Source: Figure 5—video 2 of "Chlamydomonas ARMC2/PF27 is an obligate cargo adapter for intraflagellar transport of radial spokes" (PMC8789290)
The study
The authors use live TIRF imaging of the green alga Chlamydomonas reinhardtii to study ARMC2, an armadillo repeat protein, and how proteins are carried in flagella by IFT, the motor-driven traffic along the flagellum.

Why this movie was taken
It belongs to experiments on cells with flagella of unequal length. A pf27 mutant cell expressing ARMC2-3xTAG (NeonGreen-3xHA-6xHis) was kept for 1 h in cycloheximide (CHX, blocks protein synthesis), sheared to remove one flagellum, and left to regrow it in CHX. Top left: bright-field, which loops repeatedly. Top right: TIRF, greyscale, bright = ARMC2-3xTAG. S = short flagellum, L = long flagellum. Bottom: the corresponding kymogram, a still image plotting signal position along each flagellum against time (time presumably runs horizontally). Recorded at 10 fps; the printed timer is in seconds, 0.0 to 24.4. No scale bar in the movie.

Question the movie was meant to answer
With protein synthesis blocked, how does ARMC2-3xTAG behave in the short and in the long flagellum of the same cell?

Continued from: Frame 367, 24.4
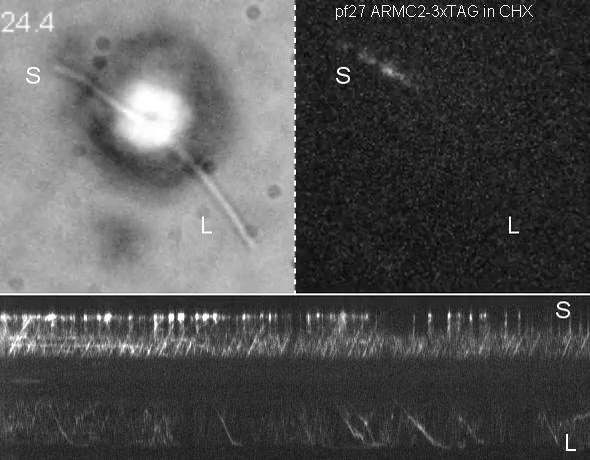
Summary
Chlamydomonas builds its flagella at their tips, and IFT trains carry proteins there from the cell body. ARMC2, the PF27 product, probably links radial-spoke precursors to these trains (from other work). With translation blocked, this cell must divide existing ARMC2 between a short, regrowing flagellum and a long one. Throughout 0.0-24.4 s most visible ARMC2 is in the short flagellum, roughly eight times the long one's signal per unit length. Beads move outward in it at, for example, 6.6-7.1, 12.6-13.1, 13.9-15.2 and 22.8-23.6 s, as expected for anterograde trains. Some ARMC2 instead stays put about a quarter of the way out until about 18.5 s. The tip is intense at moments such as 6.5, 16.3 and 18.4 s and weak at 11.8 and 24.4 s. Many changes are too quick for filling and emptying by IFT, so the flagellum probably moves relative to the glass while keeping some ARMC2 at its tip. The long flagellum is mostly near background. It receives two clear deliveries, at 3.0-5.1 and 19.9-21.2 s, and possibly a faint one at 10.2-11.3 s. After both clear runs ARMC2 lingers at its tip. Growth is too slow to see here.

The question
The movie answers partly: clearly for the bias, less so for its cause. ARMC2 moves by IFT in both flagella, but far more is visible in the short one (0.0, 6.5, 11.8, 18.2 and 24.4 s). The long flagellum still admits it, rarely (3.0-5.1 and 19.9-21.2 s). The kymogram agrees, with dense outward tracks in the short flagellum and only a few in the long. It covers about 59 s, from 2 s before the clip to well past its end, and shows both deliveries at the same times and a few more afterwards. Preferential loading of trains in the growing flagellum is the likeliest explanation, as known for tubulin (PMC4519115). One cell without an IFT marker cannot exclude differences in train number or contact with the glass, nor show that cycloheximide fully blocked synthesis.

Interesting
1. The short flagellum's tip repeatedly regains bright ARMC2 (16.3, 17.7-18.4 s), and at 14.9 s it brightens before the train then in view arrives. ARMC2 may wait there before spoke assembly or return. A persistent pool is moderately likely, but movement confounds it. Bleaching the tip and imaging recovery beside a uniform membrane marker would separate the two.

2. ARMC2 dwells at the long flagellum's tip after each clear delivery, weakly to about 6.8 s after the first and to 22.1 s after the second. This could reflect release from a train, or a train remodelling before return. Confidence in the dwelling is moderate to high, because two runs halt at the same place and a companion recording by the authors shows it too; the cause is open. Two-colour imaging with a tagged IFT protein would show whether train and cargo stop together.

3. ARMC2 makes few obvious inward runs in either flagellum. In the long one, spots wander unevenly toward the cell after the first delivery (5.3-7.6 s), slower than expected for retrograde IFT. ARMC2 may leave its trains at the tip and return by diffusion, as the authors describe in a companion recording. Confidence is moderate, since these faint spots cannot be traced back to the tip. Bleaching a flagellum to reduce background, then tracking single ARMC2 molecules alongside labelled retrograde trains, would test this.

